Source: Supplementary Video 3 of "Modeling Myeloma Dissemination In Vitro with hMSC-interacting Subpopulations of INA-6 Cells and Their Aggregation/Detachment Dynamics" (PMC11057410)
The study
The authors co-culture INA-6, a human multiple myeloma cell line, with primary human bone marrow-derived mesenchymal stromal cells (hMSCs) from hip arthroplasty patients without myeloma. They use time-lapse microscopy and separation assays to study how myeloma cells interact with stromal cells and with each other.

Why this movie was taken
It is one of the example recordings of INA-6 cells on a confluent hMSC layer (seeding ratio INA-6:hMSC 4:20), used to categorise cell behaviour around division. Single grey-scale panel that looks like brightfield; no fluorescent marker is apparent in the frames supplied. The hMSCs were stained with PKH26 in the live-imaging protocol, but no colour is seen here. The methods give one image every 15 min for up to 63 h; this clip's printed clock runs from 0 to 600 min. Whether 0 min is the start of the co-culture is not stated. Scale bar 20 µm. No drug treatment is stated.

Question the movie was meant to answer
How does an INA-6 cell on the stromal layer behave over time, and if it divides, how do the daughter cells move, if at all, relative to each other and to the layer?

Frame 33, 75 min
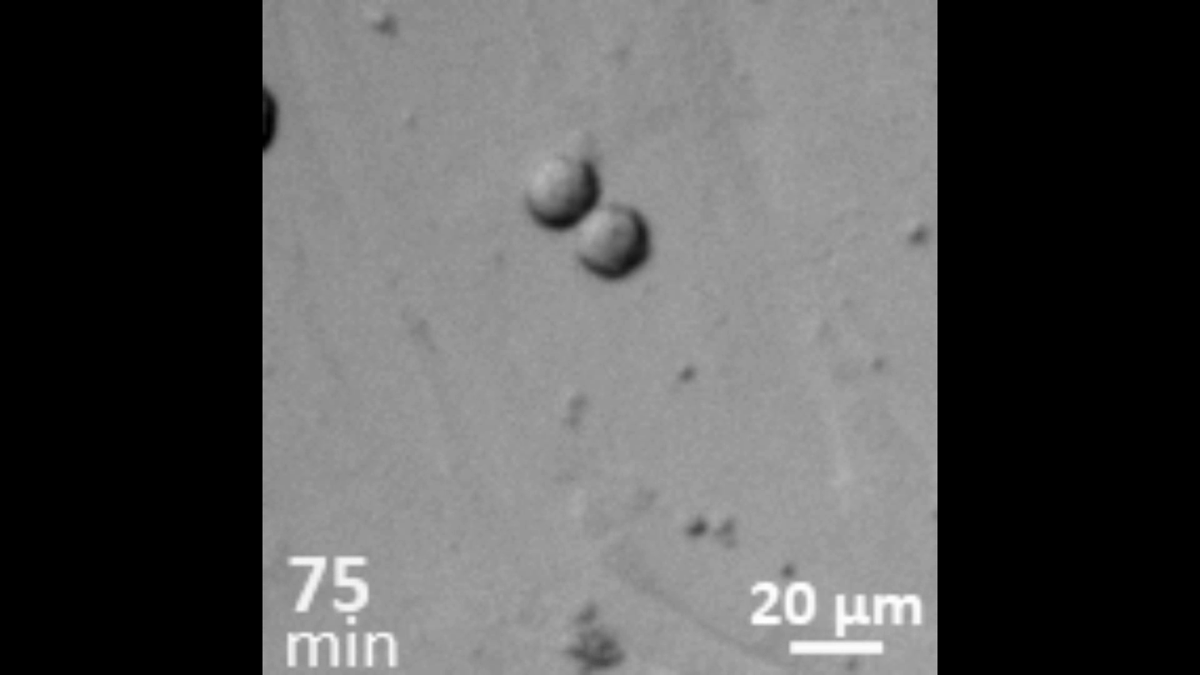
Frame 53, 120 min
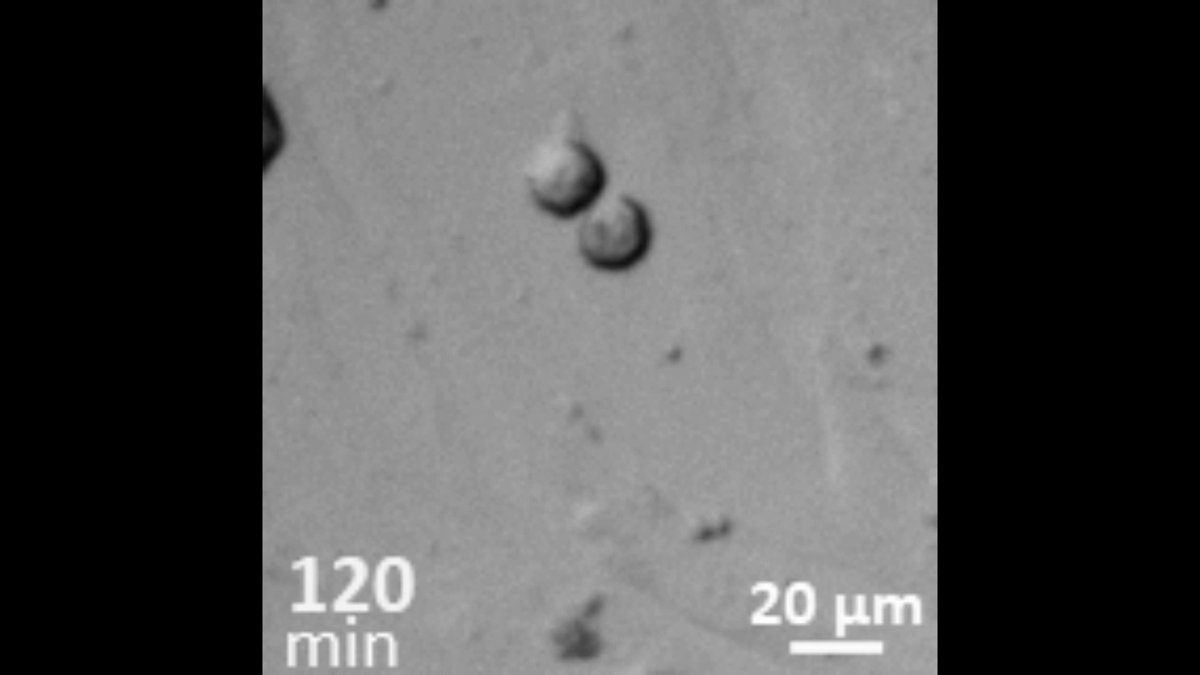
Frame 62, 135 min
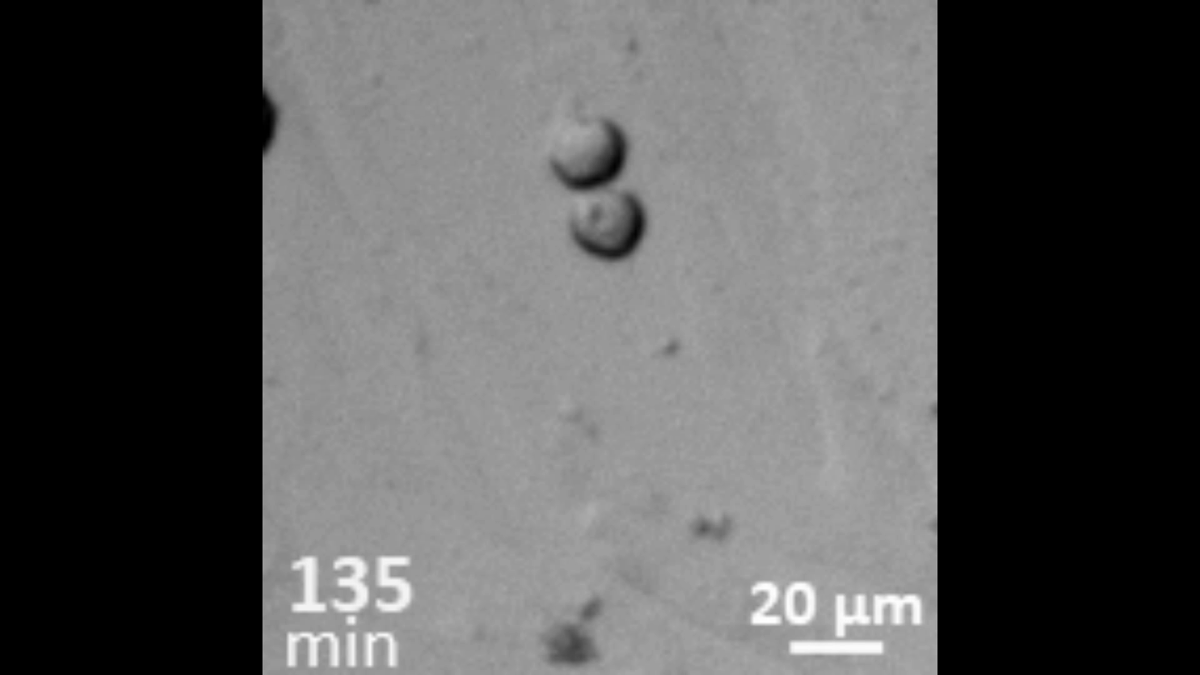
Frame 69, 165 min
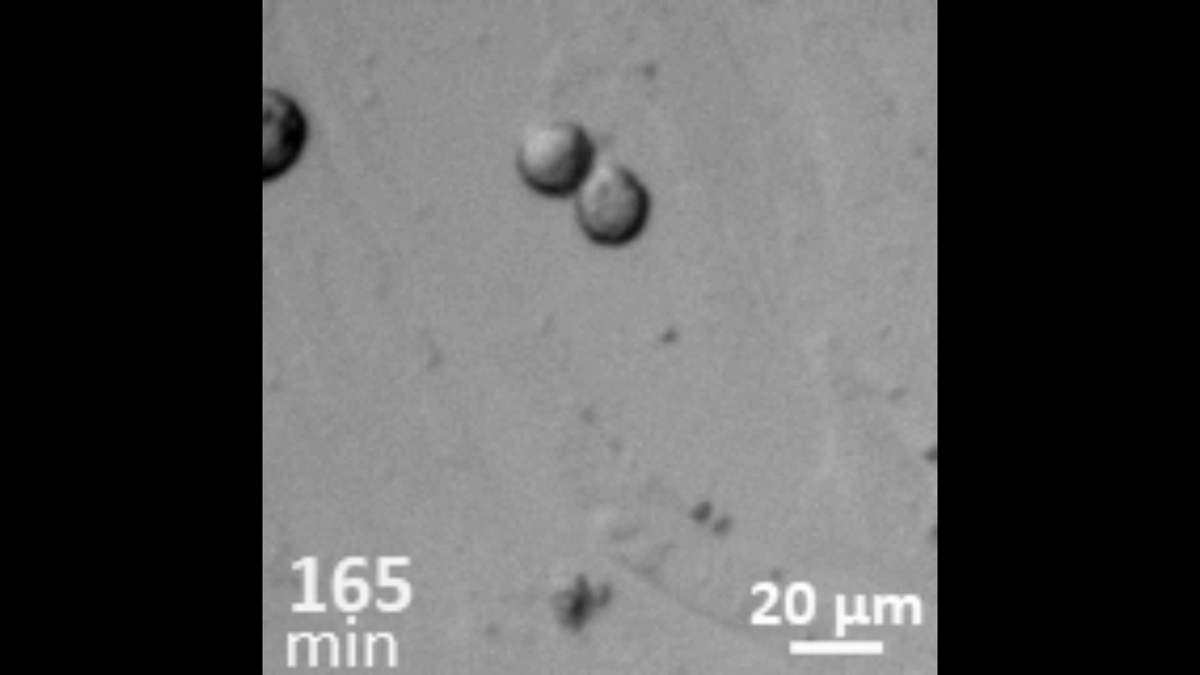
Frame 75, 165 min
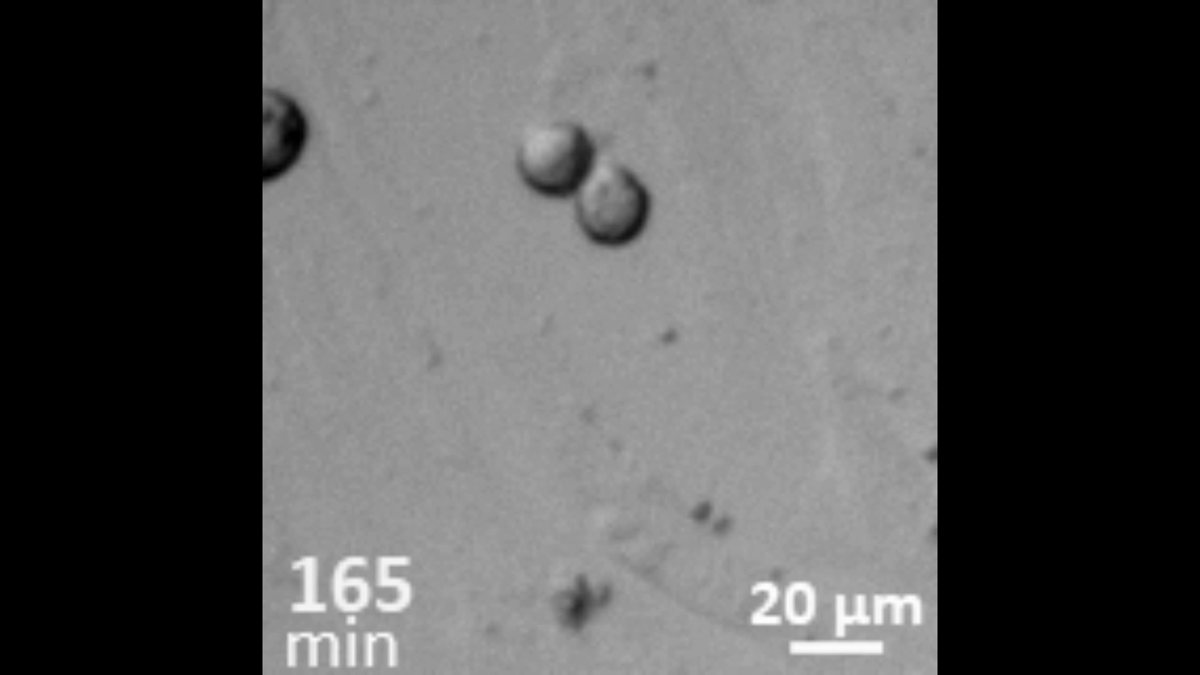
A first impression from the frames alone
The sister pair rocks within a confined angle, as if a restoring torque acts on it. Frames: I estimated the axis by eye at most printed times from 75 to 600 min. It stays within a sector of roughly 45 degrees, about 8 to 52 degrees from one fixed direction. Single 15 min steps often reach 10 to 25 degrees, and large swings are mostly undone by the next ones. Unconfined rotation with such steps over about 35 intervals would be expected to wander much further. The mean axis lies roughly along the faint hMSC edges, within about 10 to 25 degrees. Inference: something may restore the orientation, such as a groove or ridge between hMSCs, two separate anchor points, or contact guidance. The notes describe the reversals but not the confinement. One pair, coarse angles and a 15 min interval limit confidence.

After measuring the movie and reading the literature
One attached sister pair rocks without turning round
After one myeloma cell divided on a stromal layer, the line joining its two daughters swung back and forth within about 40 degrees for almost nine hours, possibly because both daughters kept hold of the layer.

Limits first. This is one pair. Whether adhesion of both daughters causes the effect cannot be tested in unlabelled images, no second two-adherent movie exists here, and the fibre-alignment test came out not significant.

A myeloma cell divides on stroma at about 60 min and its daughters stay in contact to 600 min. Across 36 real time points their axis has mean 35 deg, SD 10.4 and range 12-53. Steps are large (12.1 deg rms), yet displacement levels off at about 13-17 deg. A walk with the same steps and random signs usually spans 96 deg; 0.06% are as narrow, or 0.5-1.9% after allowing for fit noise. Sampling every 45 min or longer removes significance. The first reader's description holds for this pair.

Other pairs behave differently. In Video 2, 0 of 12 tracked pairs show the plateau: squared displacement grows 5.4-16.9 fold from 15 min to 2 h, against 1.9 fold here. None is narrower than its own random walk (p 0.22-0.99), but only 6 of 12 are long enough for that test; short stretches of the main pair fail it too. Three of the 12 span no more than 60 deg, so a narrow range alone is not special; rapid reversal is. In Video 4 the axis turns through about 400 deg before 465 min and later stays within 43 deg by slow drift (p=0.58). Both movies are cited by the authors for rolling daughters, so the contrast is expected.

The source offers the likely reason: Video 3 illustrates two daughters that both adhere, as opposed to one rolling round the other. Two grips would limit turning but allow wobble, so confinement is nearly a consequence of the chosen class. The paper plots no angle in the figures viewed. Its word 'stationary' is loose: relative shifts exceed about half a cell radius in 10 of 35 steps, although few of these have a still sister (2-4 of 35 with a different radius), which the authors' rule requires.

The pair also travels about 25 um, which speaks against grips fixed to the dish. Its axis lies 9-20 deg from local stromal edges, a closeness expected by chance about 22% of the time. In Video 2, 4 of 12 pairs lie within 20 deg of fibres, p=0.135, and the two on the most aligned stroma are over 70 deg off.

Seen: confined rocking in 1 of 1 pair, absent in 13 contrast pairs. Inferred: two grips. Not supported: fibre guidance. Confined or rocking motion from partial attachment is known for bacteria. Tracking many two-adherent pairs would settle it.

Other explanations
1. Contact guidance, groove or ridge of the hMSC layer (about 17%; may add to two grips). For: mean axis 9-20 deg from local edges in 1 pair; translation at about 11 deg from vertical (layer registration poor before about 165 min). Against: 4 of 12 Video 2 pairs lie within 20 deg of local fibres (2.7 expected), median 24.9 deg, one-sided p=0.135; the two on the most aligned stroma are 76 and 73 deg off. Not supported, not excluded. A single pair falls within 20 deg by chance about 22% of the time.
2. Chance excursion, picked because it looked unusual (about 13%). For: one post-selected pair; coarse sampling loses significance. Against: p=0.0006, or 0.005-0.019 with noise allowed for.
3. Fit jitter on a nearly fixed axis (about 5% as whole cause). For: negative step correlation. Against: swings at 135, 240 and 450 min are visible and agree within about 5 deg between fits; at 480 min the fits differ (12 against 24 deg).
4. 180 deg swaps of look-alike sisters between images: not testable at 15 min; unlikely because no measured step exceeds 28.5 deg (inference).

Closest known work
PMC11057410 (source, opened): nearest; same pair, classed as two adherent, stationary daughters. New here: the angle measured over time in 1 pair, its plateau, and the pair's travel.
PMC5491521 (opened, passages): bacteria on glass held by several reversible tethers show confined motion. Same logic; differs in nm and second scale, thermal cause and no pair.
PMC6354740 (opened, passages): transient binding gives reversible rocking of E. coli on a lipid membrane. Differs in single flagellated bacteria.
Abstract listings only: PMC5662575, PMC5394287 (contact guidance of single cells); PMC5702049 (sister separation in gut organoids).
The searches returned no report of confined pair-axis rocking in blood cells on stroma; titles and abstracts only.

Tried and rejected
First segmentation was biased by notched masks and replaced by disc fits. The rim fit is only a cross-check. Layer registration locked on fixed borders in a check and was weak; a check is usable only after about 165 min, with early shifts at the search limit. The half-radius count in a check (4 of 35) used inflated fitted radii of 45.7 px and was redone with half the centre distance (10 of 35); requiring the other cell to be nearly still left 2 of 35 at the stricter and 4 of 35 at the looser limit in a check, so the authors' mobile label is not clearly met. Video 4 centres were placed by eye. Video 2 pairs are not all proved sisters, and pair 11 includes an elongated cell. Short Video 2 tracks cannot test the range alone.

